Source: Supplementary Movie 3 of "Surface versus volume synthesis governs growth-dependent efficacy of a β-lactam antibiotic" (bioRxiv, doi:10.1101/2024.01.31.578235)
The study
The authors expose Escherichia coli growing in richer or poorer media to mecillinam, a β-lactam antibiotic that targets PBP2, an enzyme of cell-wall elongation, and measure growth, shape and survival.

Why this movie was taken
It is one of the mother machine (microfluidic) experiments, in which cells grow in rows of channels under flowing medium. Strain RJA002 (derived from MG1655) makes yellow fluorescent protein constitutively; bright shapes in this single greyscale view are most likely that fluorescence. The supplement's list says poor medium (MOPSgluMIN) and narrow BSA-coated channels (1.6 µm wide, 25 µm long). The main text instead uses this number for rich medium (MOPSgluRDM) and channels with shallow side baths, so medium and channel type are not certain. Mecillinam (1.5 µg/ml) is added at 10 h; the printed label gives the condition. Images are 5 min apart; the clock (hours:minutes) runs from 00:00 to 22:24. No scale bar. Black borders may come from image alignment.

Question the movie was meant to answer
How do the growth, division, shape and survival of cells in the channels compare before and after mecillinam is added?

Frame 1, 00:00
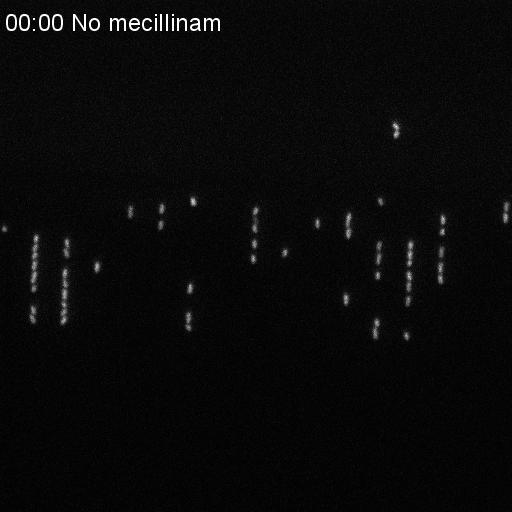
These E. coli elongate and divide in single file inside narrow channels, fed by nutrients diffusing from flowing medium, and surplus progeny are pushed out of the open end. Each rod normally keeps a constant width while it lengthens: the Rod complex, in which MreB guides the glycosyltransferase RodA and the transpeptidase PBP2, inserts peptidoglycan along the side wall. At midcell, FtsZ organises a separate machinery, including PBP3, that builds the septum. Mecillinam will block PBP2 but leave the division enzymes directly untouched. In other work this turns rods into rounder, wider cells, and whether they can still divide depends on growth rate and FtsZ supply. The ten drug-free hours provide the baseline.

At the start, the constitutive YFP reveals short, slim rods aligned along the channels, so their width control looks intact. The channels are only partly colonised: some hold chains of several cells, others just one or two with gaps between them, probably because loading was recent and growth has not yet filled the space. Dim notches within some chains could be septa or boundaries between separated sisters; one frame cannot distinguish them. The small cell size would fit slow growth or a recent stationary phase, but growth rate and medium cannot be read from this frame.

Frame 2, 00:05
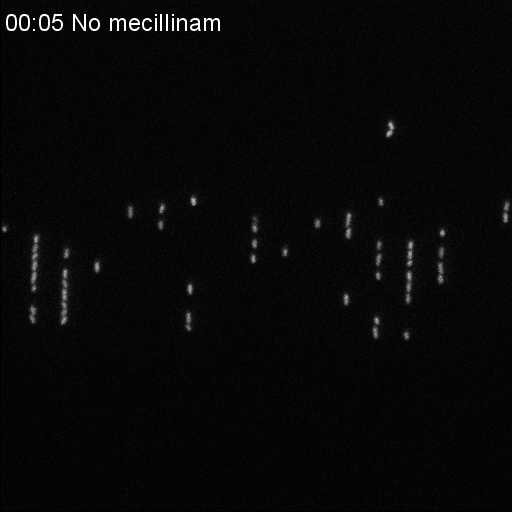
The chains are losing their outermost cells faster than growth could push them out. In three channels the end cell nearest the isolated pair has vanished within five minutes, while the neighbours below stayed almost in place. That pair probably sits in the feeding channel, since it has shifted and turned as if loosely held, so this side is likely the open end. Flow or diffusion probably carried the missing cells away; swimming out is possible, and lysis cannot be excluded, though loss of only end cells fits escape better.

So the gaps need not reflect only recent loading, as I suggested earlier; loss of cells from the channels can also create them.

The remaining rods keep their width and show no measurable elongation. Five minutes is a small fraction of a generation in poor medium, and even fast growth would add little length. Small changes in spacing within chains could be cells sliding or sisters separating, so no division is certain.

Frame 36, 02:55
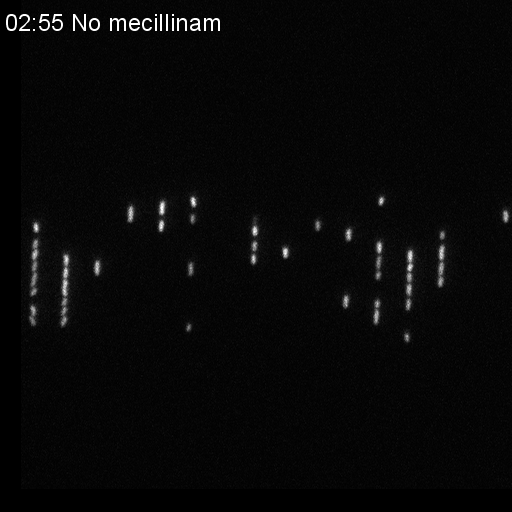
Most of these cells seem to be leaving a lag: protein synthesis picks up before visible proliferation. Over the first hour or so the rods barely change, but from about two hours YFP brightens in many cells and several, including isolated ones, have lengthened modestly by 02:55 without an obvious increase in width. I see no clear division. This favours my earlier suggestion of a recent stationary phase over steady slow growth, although poor medium could prolong the recovery.

The cells do not wake together. In several chains those nearest the presumed open end brighten most, perhaps because they meet fresh nutrients or oxygen first, which YFP also needs to mature. Yet some outer cells stay dim, one almost ghostlike, so individual dormancy or damage probably matters too; dimness alone does not show death.

Early on, more outer cells left, the isolated pair disappeared, and others slid along their channels. Growth has not yet refilled these gaps.

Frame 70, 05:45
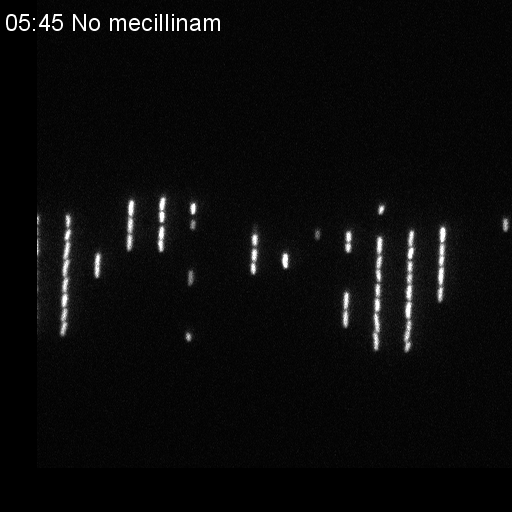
The population has now left lag: elongation and division are coupled again, and growth is filling the channels. One lone cell near the presumed open end has become a short chain almost three times its original length. A deeper lone cell lengthens slowly at first, nearly doubles between about 04:20 and 05:45, and develops a clear midcell boundary. Neighbouring chains close their gaps. The cells keep a slim outline throughout, as expected when PBP2-dependent side-wall synthesis and FtsZ-directed septation are both working.

Allowing for image drift, one long chain extends from a nearly fixed inner end, which supports the open-end assignment. A dim outer cell is carried outward on another chain and is gone by 05:45, probably expelled.

YFP also brightens deep in the chains, so inner cells were probably delayed rather than permanently starved. Recovery remains uneven: several faint cells neither grow nor brighten, and one bright isolated cell barely lengthens, so YFP signal alone does not predict proliferation.

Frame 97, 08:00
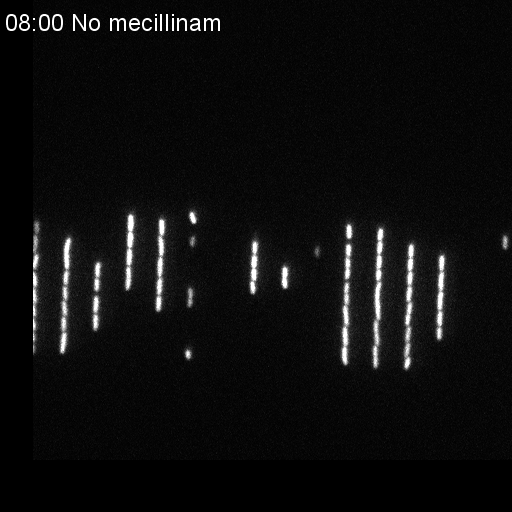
The cells are now in sustained exponential growth. The deep lone cell seen earlier increases its length roughly 2.5-fold in 135 minutes. It divides into two clearly separated sisters by 07:15, and further midcell boundaries appear by 08:00. Two partly filled chains, measured after they lose outer cells, also double in roughly 95–115 minutes. This fits minimal medium much better than rich medium, where doubling is usually well under an hour, although limited nutrient supply could also slow growth.

Chains with empty space behind them extend inward, while two separated groups grow until they meet. In the full channels, growth pushes toward the open end, and chains repeatedly shorten as outer cells leave, then regrow. Chain length therefore underestimates proliferation.

Width stays slim, so side-wall synthesis and division remain balanced. The bright isolated cell I called barely lengthening has now grown about 1.5-fold, so it was slow rather than arrested; several dim cells still scarcely grow. One of these, second from the mouth in its channel, brightens until about 07:10, then loses roughly 40% of its YFP by 07:20 without losing its outline or recovering. Its neighbours keep their signal, so its envelope probably leaked, which means that such failures can occur without the drug.

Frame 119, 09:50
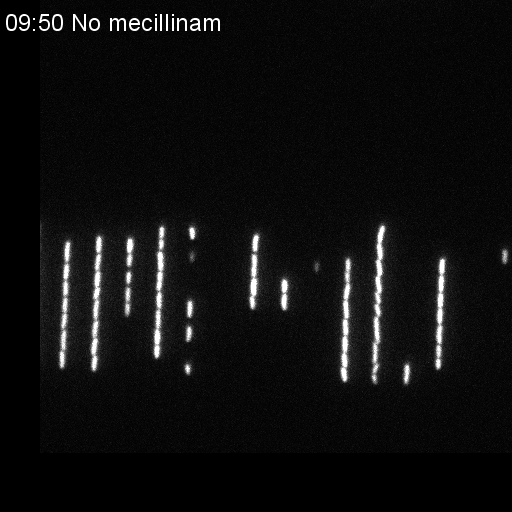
The population enters mecillinam treatment still in slow, balanced growth. One partly filled chain doubles from 08:00 to 09:50 while its inner end advances to the channel's inner region, giving a doubling time near 110 minutes, or less if outer cells left unseen. Two deep isolated cells divide into pairs, and one pair also brightens, so recovery continues in cells that lagged. Width stays slim and septa appear regularly, as expected while PBP2 and FtsZ-directed synthesis remain coordinated.

Retention is much less stable than growth. A nearly full chain breaks into separated groups at 08:35 and is down to one deep cell by 09:15. The groups loosen progressively, so sliding or flow probably carried them out, although each departure is not seen and lysis is not excluded. Another long chain becomes kinked, probably as growth compresses it within the channel. Cell loss will therefore be poor evidence of killing after the drug arrives. A few faint cells still neither grow nor divide.

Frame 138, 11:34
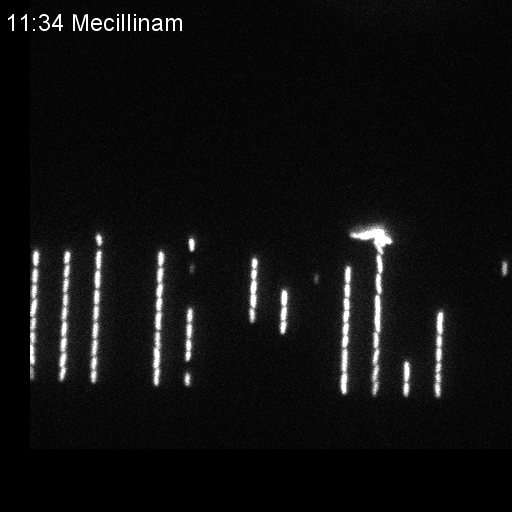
The E. coli still elongate and divide through early mecillinam exposure. The label changes between 10:20 and 10:34, somewhat after the planned 10 h, so exposure has probably lasted little more than an hour, less than one doubling. The deepest lone cell forms a short chain about 1.8-fold longer than at 09:50 and continues lengthening after the label changes. Other isolated cells grow more slowly, as before. Boundaries still form, and width is within about 2% of its pre-drug value. Blocking PBP2 need not stop mass growth or septation at once; the existing rod-shaped wall probably preserves width until new synthesis reshapes it.

Growth also expels cells. The kinked chain pushes out of its channel by 10:20, then its outer cells collect at the mouth and bend sideways while the remaining chain straightens, suggesting relief of compression. This began before the label changed, so crowding explains it better than mecillinam. Other channels lose outer cells and one empties without visible swelling, so escape remains likelier than killing.

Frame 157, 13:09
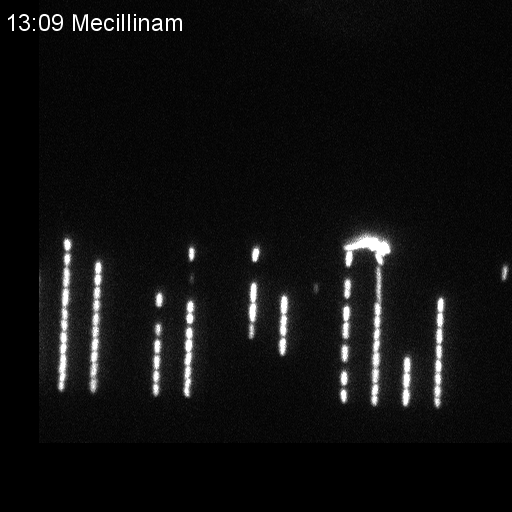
The E. coli keep growing and dividing under mecillinam, but their width control is beginning to fail. By 13:09, about 2.6–2.8 h on drug, median cell width is roughly 12% above its pre-drug value while length is almost unchanged, so the beaded chains contain plumper cells rather than clearly shorter ones. This is probably the first sign of PBP2 inhibition: side-wall synthesis loses its grip on width while FtsZ-directed septation continues.

One cell fares worse. In the channel under the mouth cluster, an unusually long cell dims between 11:44 and 11:49, shortens by about a fifth and narrows slightly. It then stays dim and slim without lengthening as its neighbours widen. Sudden shrinkage with YFP loss suggests a leaking envelope and falling turgor, although a single case before any clear widening cannot be pinned on the drug.

Three partly filled chains lengthen only about 1.3–1.4-fold in 95 minutes. Allowing for the widening, their volume rises roughly 1.6-fold, so mass growth has slowed less than length suggests.

The cells still push outward: an expelled pair tilts at one mouth at 12:54 and is gone by 12:59, while the mouth cluster arches to a neighbouring channel. Other chains loosen into separated cells, although loosening also occurred before treatment.

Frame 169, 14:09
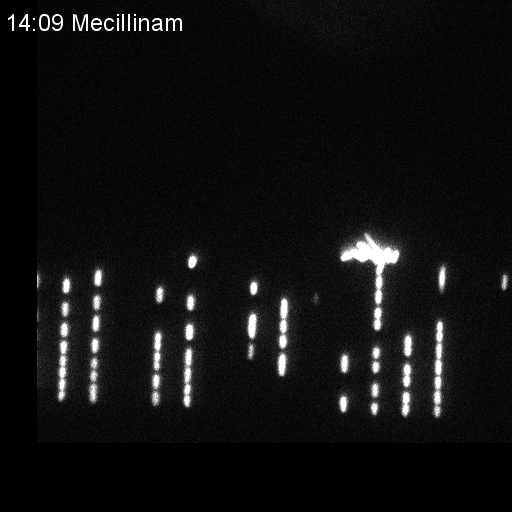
The E. coli keep growing and dividing about 3.6–3.8 h into mecillinam, and the shape change is now clear. Median width is about 20% above its pre-drug value while median length has barely changed, so the cells are plumper and the chains look like strings of beads. Blocked PBP2 probably leaves side-wall synthesis too weak to hold the original width, while the septal machinery still works: an outer pair that is joined at 13:39 separates by 13:59. The deepest short chain becomes about 1.7-fold longer, partly through gaps opening between its cells, so mass growth continues, though length alone cannot give its rate.

The dim, slim cell that shrank earlier below the mouth cluster never lengthens or widens, and its neighbours push it into the cluster by about 13:54. Its failure to join the widening fits a cell whose envelope has failed better than one that simply grows slowly.

Chains break up more widely, and one channel falls from about seven cells to two. Outer cells slide out or tilt at the mouths before vanishing, and a faint cell is carried out too. This still fits expulsion; I see no new YFP loss.

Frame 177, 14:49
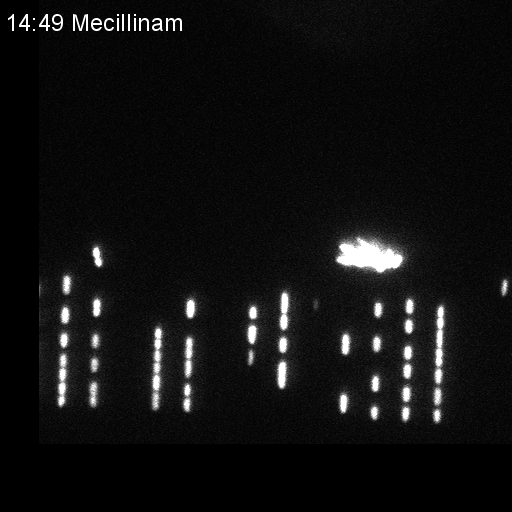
The *E. coli* keep dividing about 4.3–4.5 h into mecillinam, so FtsZ-directed septation clearly persists while PBP2 is inhibited. In the channel beside the one under the mouth cluster, the large outer cell pinches and becomes two cells by 14:34. Elsewhere a longer cell splits by 14:44 into a shorter outer and a longer inner sister. That inequality could mean weaker midcell placement, but one division is thin evidence. Cell width is now about a quarter above its pre-drug value and rising only slowly, while length stays steady. Division keeping pace with slow growth probably limits cell size, but narrow channel walls could also restrain further swelling, and these channels alone cannot separate the two.

The longest intact chain extends roughly 1.2-fold in 40 minutes, consistent with continued growth, although small gaps contribute. The dim innermost cell in the channel with the unequal division remains almost unchanged.

Expulsion is fast: the outer half of the chain under the cluster moves out within 15 minutes as the cluster thickens, leaving four separated cells. Several other outer cells vanish between frames, and one joined pair bends at its junction outside a mouth. I see no clear lysis.

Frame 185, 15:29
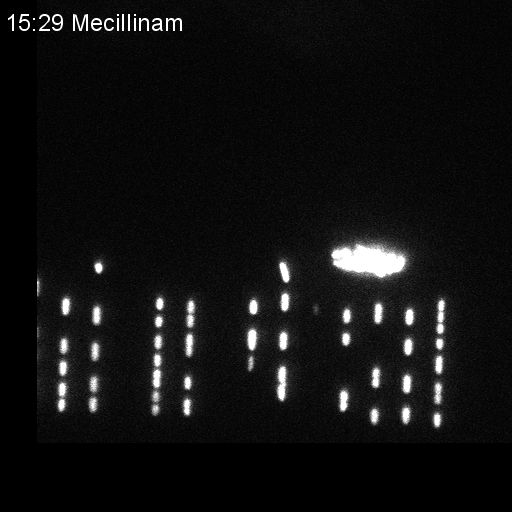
The *E. coli* still complete division about 4.7–5.1 h into mecillinam. In the channel beside the one under the mouth cluster, an outer cell pinches by 15:04, forms two sisters by 15:14, and these have moved well apart by 15:29. A deep cell in the channel nearest the tilted outer cell lengthens about 1.2-fold and constricts near its middle. Both sister pairs are roughly equal, which weakens my suggestion of poor midcell placement. FtsZ-directed septation probably still keeps pace with growth, so most cells stay short rather than swelling progressively. One notably plump cell lengthens without dividing, while its dim inner neighbour again barely changes.

Separation and outward sliding continue to empty channels: several outermost cells leave between frames, and one chain falls from six cells to four despite continued growth elsewhere. The mouth cluster broadens, through growth, captured cells or both. A round cell at another mouth could be truly rounded or a short rod seen end-on. I see no clear lysis.

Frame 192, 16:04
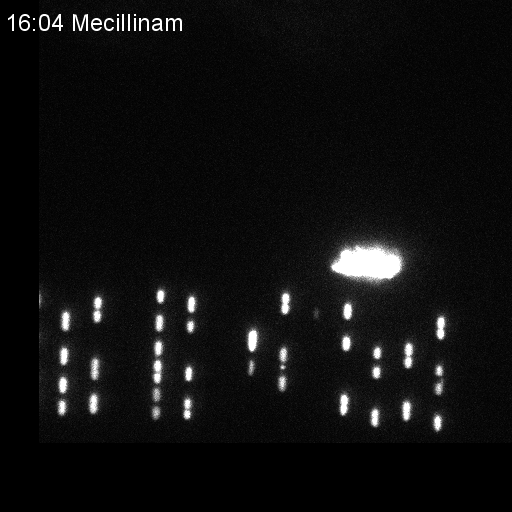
The *E. coli* keep dividing about 5.3–5.7 h into mecillinam, but one division may have damaged its daughters. In the channel that held the tilted outer cell, the deep constricting cell separates by 15:34–15:39 with a tiny bright body between its sisters. The inner sister dims within one step, by 15:34, and the outer by 15:44, while neighbours stay bright. Such stepwise, lasting loss suggests YFP leaking through a compromised envelope, perhaps weakened at the septum; the small body could be a minicell or bleb. Both sisters keep their outlines and part of their YFP, so this is not proven lysis, and focus could contribute.

Elsewhere septation looks normal: a deep cell under the cluster splits into equal, short sisters between 15:34 and 15:49, and outer cells in several channels pinch into pairs. The plump cell neither divides nor clearly lengthens.

Outer cells still leave rapidly. One vanishes beneath the cluster just as a bump appears on it, so capture probably helps the cluster thicken.

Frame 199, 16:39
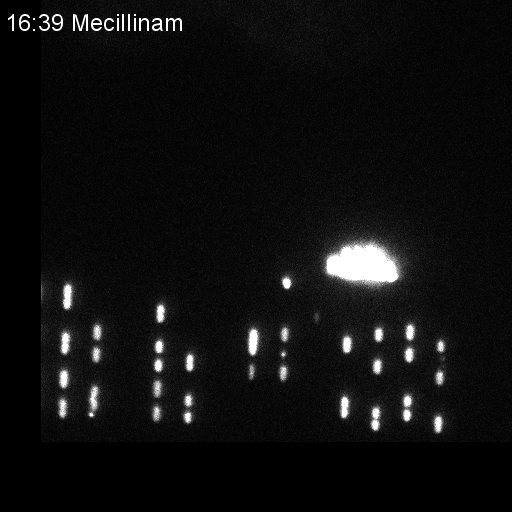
The *E. coli* still divide about 5.8–6.3 h into mecillinam, but a second site now shows a possible wall defect. In the channel next to the outermost one, far from the mouth cluster, the deepest cell forms a waist by 16:29. By 16:34 its outline turns irregular and a tiny body appears at its inner pole, becoming bright by 16:39. The cell's YFP has not fallen, so its envelope still holds; a small bleb or minicell pushing out at a pole is the simplest reading. A weak spot there would mean that damage need not be confined to the septum.

The previously dimmed sisters neither regrow nor rebrighten, which favours lasting damage over focus. Yet the moderately dim middle cell in the newly affected channel separates into two, so dimness alone does not mean arrest. In the outermost channel on the cluster side, two small sisters move apart with a faint shred of material between them, and both keep most of their YFP, so a septum can shed fragments without killing either daughter.

Two deep cells beyond the cluster divide equally by 16:39, and the plump cell lengthens roughly 1.2-fold undivided, so it is not growth-arrested. Outer cells leaving six or more channels still fit expulsion.

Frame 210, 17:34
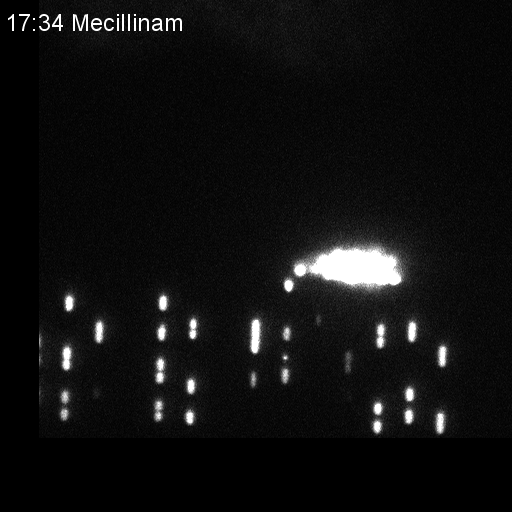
The *E. coli* still divide about 7 h into mecillinam, but some now lyse in place. The cell with the bleb-like body loses about 90% of its YFP between 16:39 and 16:44, leaving a faint, stationary remnant, as expected if its envelope ruptured. Two channels beyond the dimmed sisters, a deep cell constricts by 17:09, then dims sharply between 17:19 and 17:24 with a faint haze along its channel, as expected if YFP escapes. The dim cell then slides outward, fading as it goes, while its bright outer neighbour moves to the mouth and is gone by 17:34; the dim cell left there is therefore most likely the leaking one. In both cases constriction came first, which again hints at a vulnerable septum, though timing alone cannot show this.

Most neighbours stay bright, and cells in several channels pinch into roughly equal pairs. The two dimmer siblings outward of the first lysed cell both lengthen, and in the outermost channel on the cluster side the inner of the sisters that shed a faint shred lengthens and brightens about twofold, so modest dimness is not damage. The plump cell grows another 1.3-fold undivided, so its division probably lags behind growth.

Outer cells still slide away; one newly arrived beside the mouth cluster links it to the round cell.

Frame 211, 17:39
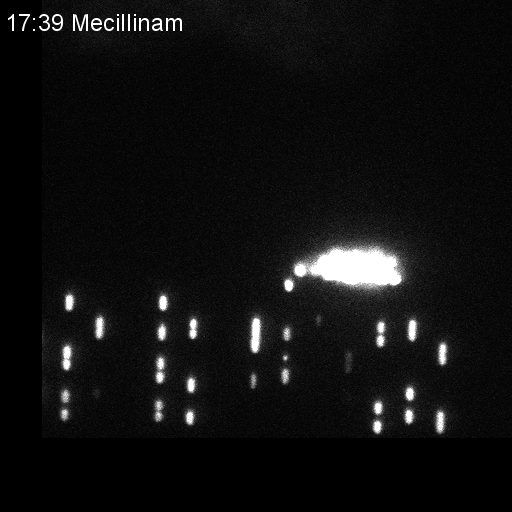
The dim *E. coli* left in the channel with the recent lysis keeps losing YFP. Its two-lobed body holds its position but is about a third fainter at 17:39 than at 17:34, while bright cells elsewhere keep their signal. Continued loss without movement suggests an envelope still leaking cytoplasm, rather than a healthy, weakly expressing cell, and continues the fall that began when the deep cell dimmed. The lobes fit the constriction seen before it failed, so both halves probably leaked together. One five-minute step leaves a focus change possible.

Otherwise the population barely changes, as expected when the interval is a small fraction of a generation. The dimmed sisters and the small body between them stay as they were, with no further leakage or recovery visible. Several pinched pairs remain together, and the plump cell is still undivided. A few bright outer cells slide slightly toward the open end, but none clearly leaves.

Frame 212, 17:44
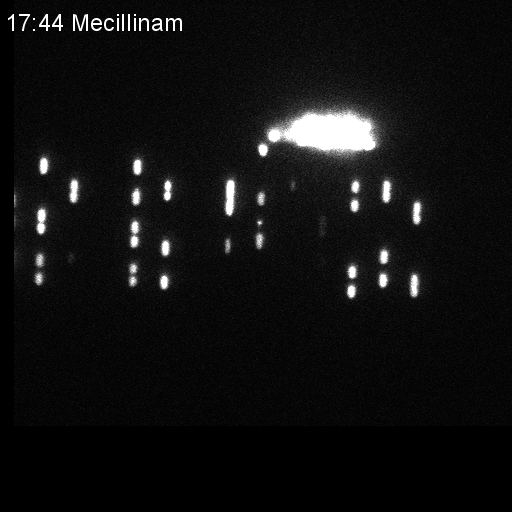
The *E. coli* complete another separation about 7–7.4 h into mecillinam, while the leaking cell continues to fail. In the channel just beyond the lysis site, two joined outer sisters now have a clear gap between them. The inner sister stays put and the outer one moves toward the mouth, so the septal wall has probably been cut and the freed sister has slid away. Both stay bright and similar in size, so this division shows no sign of the envelope damage suspected elsewhere. The outer cells of the next two channels also slide slightly outward but remain inside; the whole field jumped, so only movement relative to neighbours counts.

The two-lobed remnant is fainter again without moving. A second successive loss of YFP, while neighbours stay sharp and bright, makes a focus change less likely and ongoing leakage more likely. The earlier dimmed sisters and their small body remain unchanged, and the plump cell is still undivided, with no measurable lengthening in five minutes.

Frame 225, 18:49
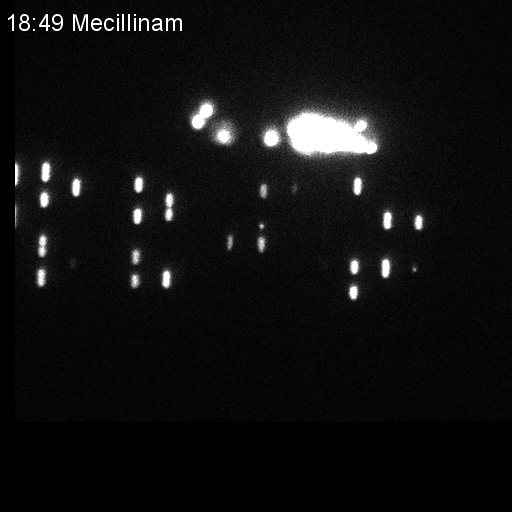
The *E. coli* still divide a little over 8 h into mecillinam, and one division sheds a piece of the cell without killing it. In the outermost channel on the cluster side, the deep cell lengthens and is clearly constricted by 18:14. At 18:19 the whole two-lobed body has slid outward, trailing a faint thread from its inner pole, and by 18:24 only a tiny bright speck remains behind. The body keeps its length and total YFP, and the speck holds only about 6% as much. A pinched-off minicell or membrane fragment therefore fits better than lysis of a sister, although it again suggests a weak pole. The outer sister has left by 18:29, probably by sliding out, and the inner one survives.

The plump cell finally pinches by 17:54, about three hours after it was born, so its division was delayed, not blocked. The resulting pair leaves by 18:14, possibly joining the loose cells at the mouth. Elsewhere, a deep cell constricts between 18:29 and 18:39 into equal lobes, and several pairs separate and slide outward.

The leaking remnant fades almost completely, while the earlier dimmed sisters neither grow nor recover. Loose cells drift from the cluster, so attachment there is weak.

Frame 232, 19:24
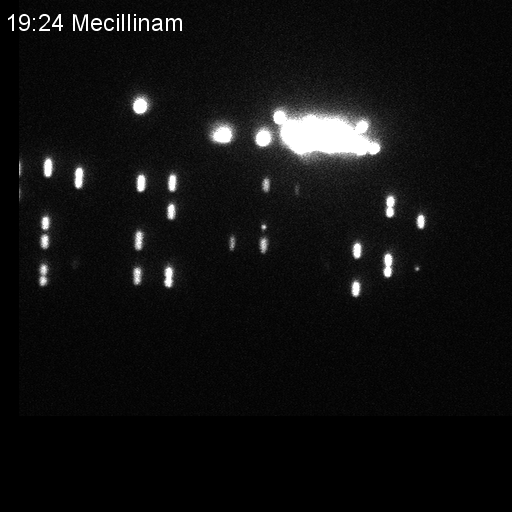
The *E. coli* sustain growth and division about 8.8–9.1 h into mecillinam, and I see no new lysis. In the second channel from the survivor's side, and in the channel with the freshly separated pair, deep cells lengthen about 1.2–1.3-fold in 35 minutes and constrict into near-equal lobes. Other deep cells lengthen as little as 1.1-fold. These rates span the pre-drug doubling time and slower, so PBP2 inhibition has not stopped mass growth, though few cells are measurable. Elsewhere a constricted deep cell remains joined, while sisters separate by 18:59 and slide apart. Continued septation probably helps keep these cells short.

The survivor that shed the small speck does not lengthen, so the event may have left it impaired. It dims at 18:59 and recovers by 19:14. YFP resynthesis is unlikely to be that fast, so it probably tilted or left focus; brief dimming alone is poor evidence of leakage. The long-dimmed sisters still do not regrow, although the outer one slides outward.

Three channels lose bright outer cells between frames, consistent with escape, and another cell appears at the cluster's edge.

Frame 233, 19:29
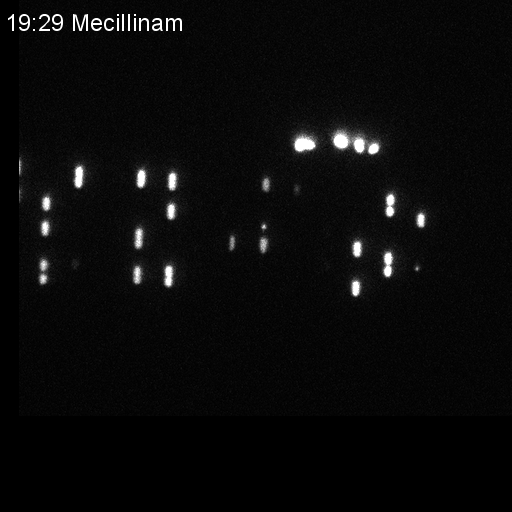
The flow has swept away most of the *E. coli* collected outside the channels, while those inside stay bright and in place. Within five minutes the bulk of the mouth cluster disappears together with three separate cells beyond it, leaving only a short row near the mouths. Simultaneous loss without haze or remnants fits detachment by flow far better than lysis, and supports weak attachment. The leftover cells look broad and rounded: without channel walls, PBP2-inhibited cells could round up, but stacking, end-on views and saturation would also widen them.

Inside, septation continues. In the outermost complete channel on the side away from the cluster, the deepest constricted pair now shows a gap, while the two cells ahead slide outward and the outermost leaves. Two constricted pairs in the channel second from the survivor's side show deeper notches, probably advancing septa. The dim sisters and their small body remain unchanged, with no new YFP loss.

